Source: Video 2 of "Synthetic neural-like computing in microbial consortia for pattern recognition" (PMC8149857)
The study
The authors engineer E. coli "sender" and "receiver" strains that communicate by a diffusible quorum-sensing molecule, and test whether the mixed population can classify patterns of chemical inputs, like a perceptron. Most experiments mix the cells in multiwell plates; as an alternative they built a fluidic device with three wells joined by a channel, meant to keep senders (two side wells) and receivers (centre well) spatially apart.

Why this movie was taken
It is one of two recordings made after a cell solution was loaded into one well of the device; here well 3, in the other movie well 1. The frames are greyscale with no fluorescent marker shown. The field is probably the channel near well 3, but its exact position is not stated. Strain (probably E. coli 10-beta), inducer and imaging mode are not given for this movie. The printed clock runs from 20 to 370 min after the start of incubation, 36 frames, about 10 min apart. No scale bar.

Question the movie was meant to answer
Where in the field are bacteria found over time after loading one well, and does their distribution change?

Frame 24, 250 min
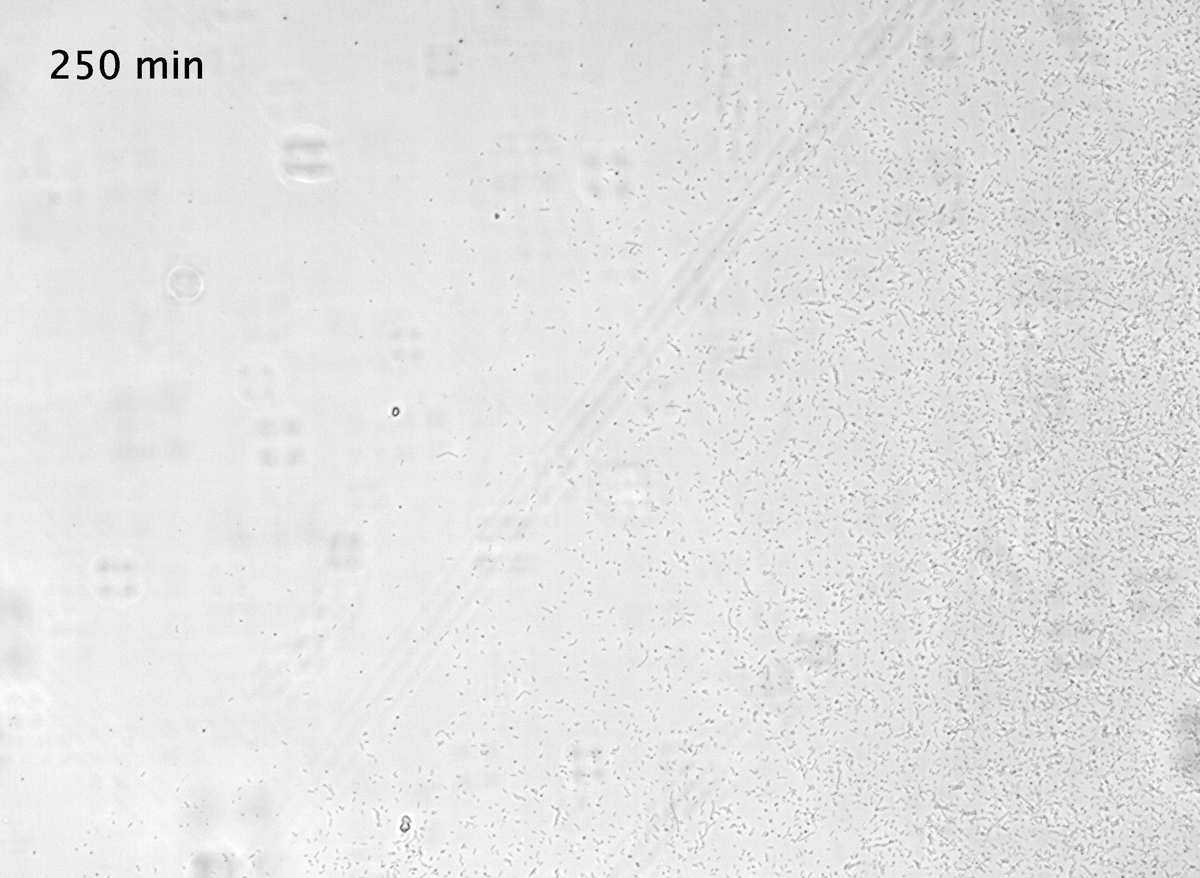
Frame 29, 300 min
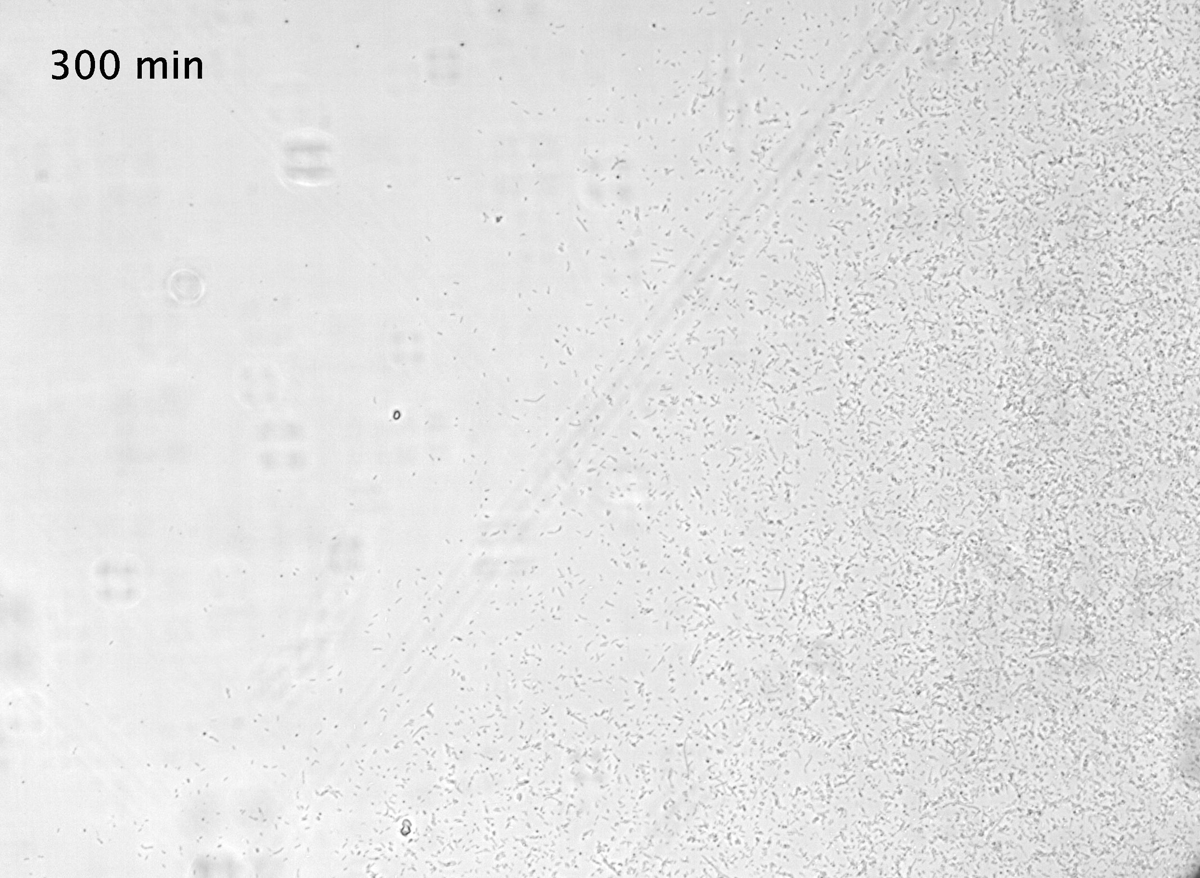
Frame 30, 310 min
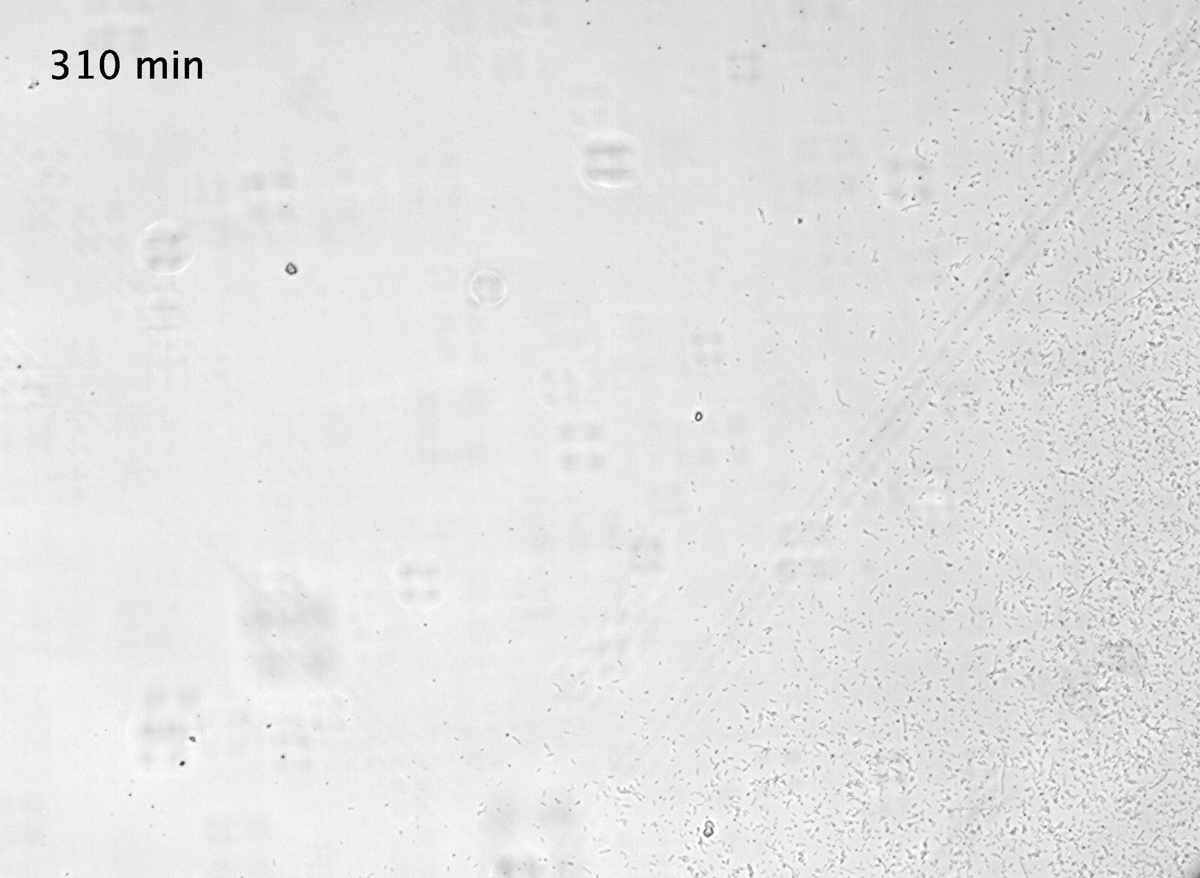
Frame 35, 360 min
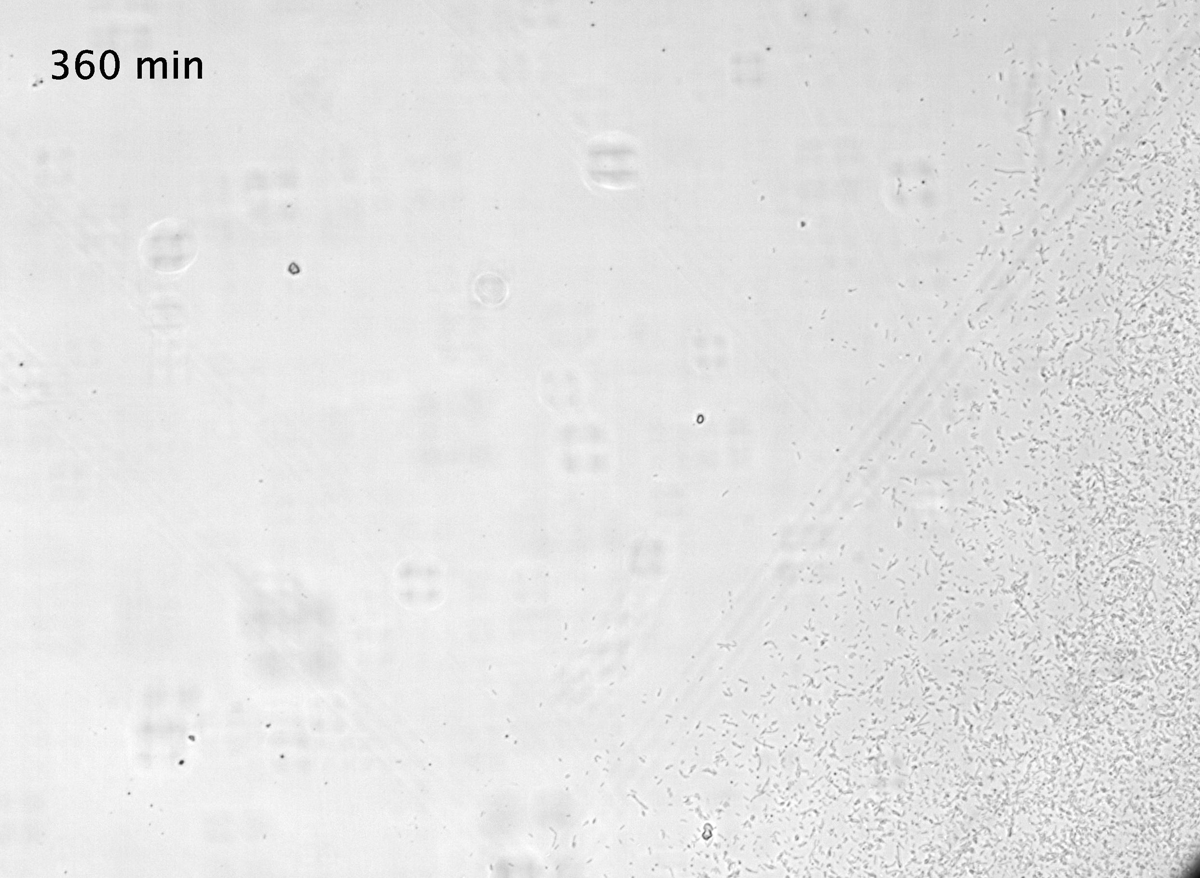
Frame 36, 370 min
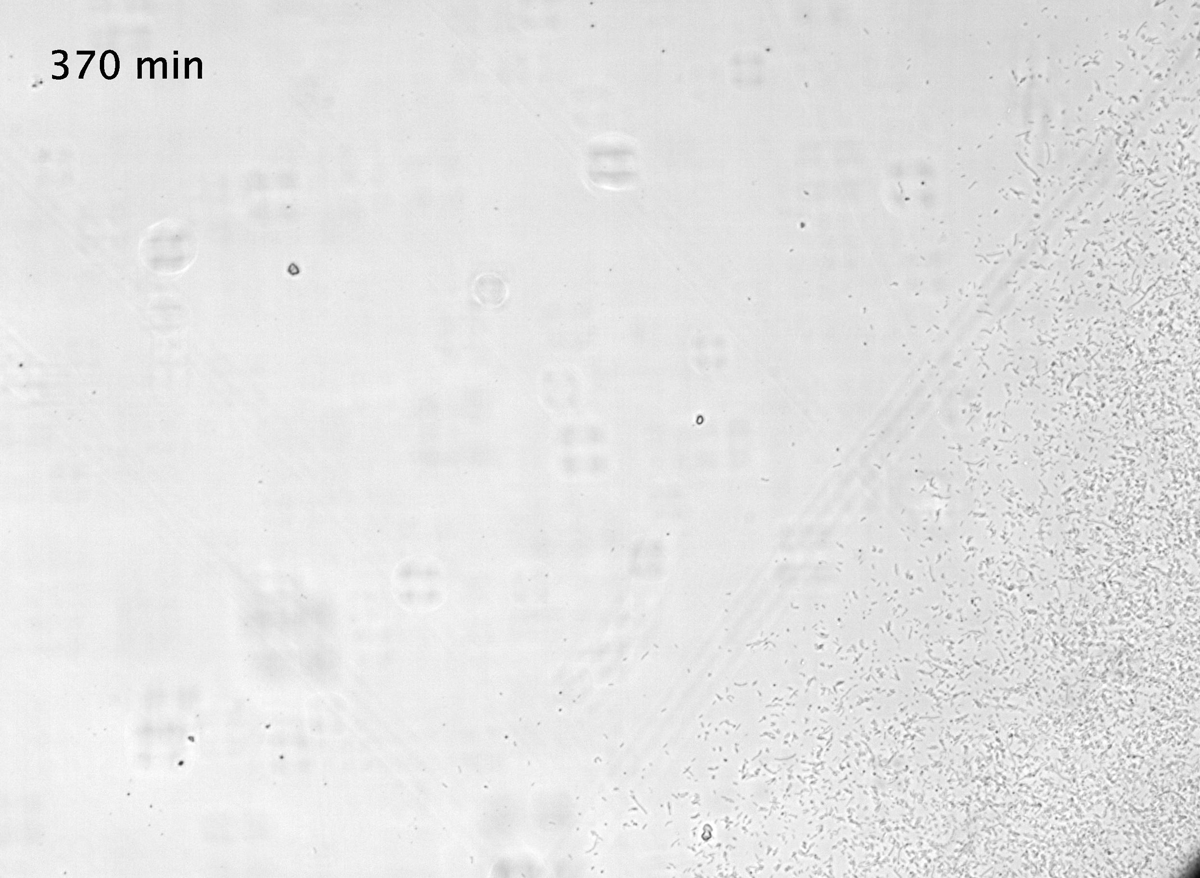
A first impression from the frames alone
The margin loses loose cells while the interior keeps packing. Seen: relative to the device marks, rods beyond the diagonal become sparser, most clearly from about 340 min, while the interior merges into a near-continuous carpet and the density step sharpens. Established: division and Brownian scatter should blur a density step, not sharpen it. Inference: something removes or recalls cells. A return current, directed swimming (for example toward oxygen or nutrients at an open well), departure to another depth, or capture of loose cells at the carpet edge could all do this. If swimming toward the well is responsible, the population would be partly containing itself, which the device design does not assume.

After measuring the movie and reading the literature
Bacterial front in channel drifts back toward well
In one recording, bacteria that had spread out of a loaded well into a joining channel stopped advancing after about four hours and then slid slowly back toward the well, probably carried by slow fluid drift, although the cause was not tested.

What cannot be settled first: this is one movie without beads, z-stacks, sealed wells or a non-motile strain, so the cause of what follows is inferred.

The first reader saw the outer margin lose loose cells while the interior filled. That is real. After correcting three stage moves, objects beyond the diagonal mark fall from 554 to 258 between 290 and 370 min, at 3 of 3 thresholds in sign. Neither the dirt nor the remaining cells lose sharpness, and faint cells do not become commoner.

The whole movie shows more. The population edge creeps, advances quickly from 170 to 250 min, stalls at 260-290 min, then retreats at 4 of 4 density levels by 83-157 px. Shifting the earlier profile inward describes the late frames better than thinning it everywhere in 4 of 4 frames, though a combination is better still. The step therefore mainly moves back and also sharpens.

Individual rods support this less strongly. One recognisable filament moves toward the dense side in 6 of 6 steps while turning. Mobile rod matches go leftward in 38 of 46 cases before the stall and rightward in 25 of 32 after it. Many such matches could be chance: the identity-breaking null yields up to two thirds as many, with mean near zero except in the earliest group. Longer linked tracks have the same signs but are not significant (9 of 15 inward late), and several long filaments stay put. Well 3 is on the right, so the movement is back toward the source.

Slow fluid drift is the best explanation. Mean motion is orders of magnitude below swimming speed, and by my estimate less than a microlitre per hour would suffice in a 100 um x 5 mm channel. Unequal evaporation, thermal convection or cell-made buoyancy could drive it. Biased swimming and partial loss to another depth remain possible. Changes in front speed lie close to stage moves, though rightward matches (6 of 7) precede the last one.

The other movie does not show a retreat: its front advances in 9 of 10 frame pairs, but it ends at 305 min.

The paper says only that cells 'diffuse leftward' and told reviewers that they diffuse freely; Supplementary Figs 7-9, 32 and 33 do not show a reversal. The nearest paper opened, PMC8536744, notes residual flow as a challenge in PDMS chips. What is new is one instance: spread in this recording is not diffusion alone, and slow drift could also carry the signal.

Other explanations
1. Biased swimming toward the well (about 10%). For: direction; motility untested. Against: very slow mean motion, filaments drift while turning, outward motion earlier. Chemotactic bias of short cells is not excluded.
2. Departure to another depth (about 7% as main cause). For: 100 um channel, one focal plane, no z-stack; some extra thinning or sharpening beyond a shift. Against: cell and dirt focus constant, no rise in faint objects; a shift beats uniform thinning. Loss that grows outward was not fitted, so it may contribute.
3. Capture at the carpet edge (about 5%). For: step sharpens. Against: the densest contour also retreats.
4. Death or lysis (about 3%). Does not predict the moving filament.
5. Artefact of stage moves, alignment or focus (about 5%). For: front-speed changes lie close to the stage moves at 160-170, 240-250 and 300-310 min. Against: stall and retreat each unfold within a fixed field; rightward rod matches (6 of 7) already in frames 26-29. Handling as the trigger of a real flow change remains possible.

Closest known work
Nearest paper opened, apart from the source: PMC8536744 (opened by keyword), E. coli travelling bands in a thin channel, which notes that residual flow in elastic PDMS chips may be a challenge. Same: bacteria spreading in a microchannel and stray flow recognised. Different: chemotactic bands in a rigid chip, no front retreat in the passage read. Source PMC8149857 (opened): only leftward diffusion described. Abstracts only: PMC7146476 (flow driven by well liquid height, 18.6 uL/h, no bacteria); PMC8158514 (high water evaporation as a PDMS limit); PMC12893296 (solute gradients move colloids). From memory, not found in searches 31, 32, 35: buoyant plumes from non-motile E. coli (Benoit and colleagues, about 2008), flow generated by growing colonies (Atis and colleagues, about 2019). Left as new: only this one record of an advance, stall and retreat of an E. coli front in an open-well channel.

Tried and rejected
Block cross-correlation of cell texture: no usable signal in the dense region, static or compression pattern elsewhere; it gave no case where it demonstrably detects cell motion, so it counts neither way. Multi-frame linking: same signs, not significant. Rods >=24 px in frames 33-36 mostly stationary. A second long filament moves right from frame 30 to 32 but its identity after that is uncertain and its later steps are mixed; not used. x-binned counts diluted the oblique front. Movie 1 positions across stage moves not used because some jumps were mis-registered. Rod group frames 16-20 is unreliable because its null is not clearly zero. Not run: a model in which cell loss grows outward, which could mimic part of the retreat.

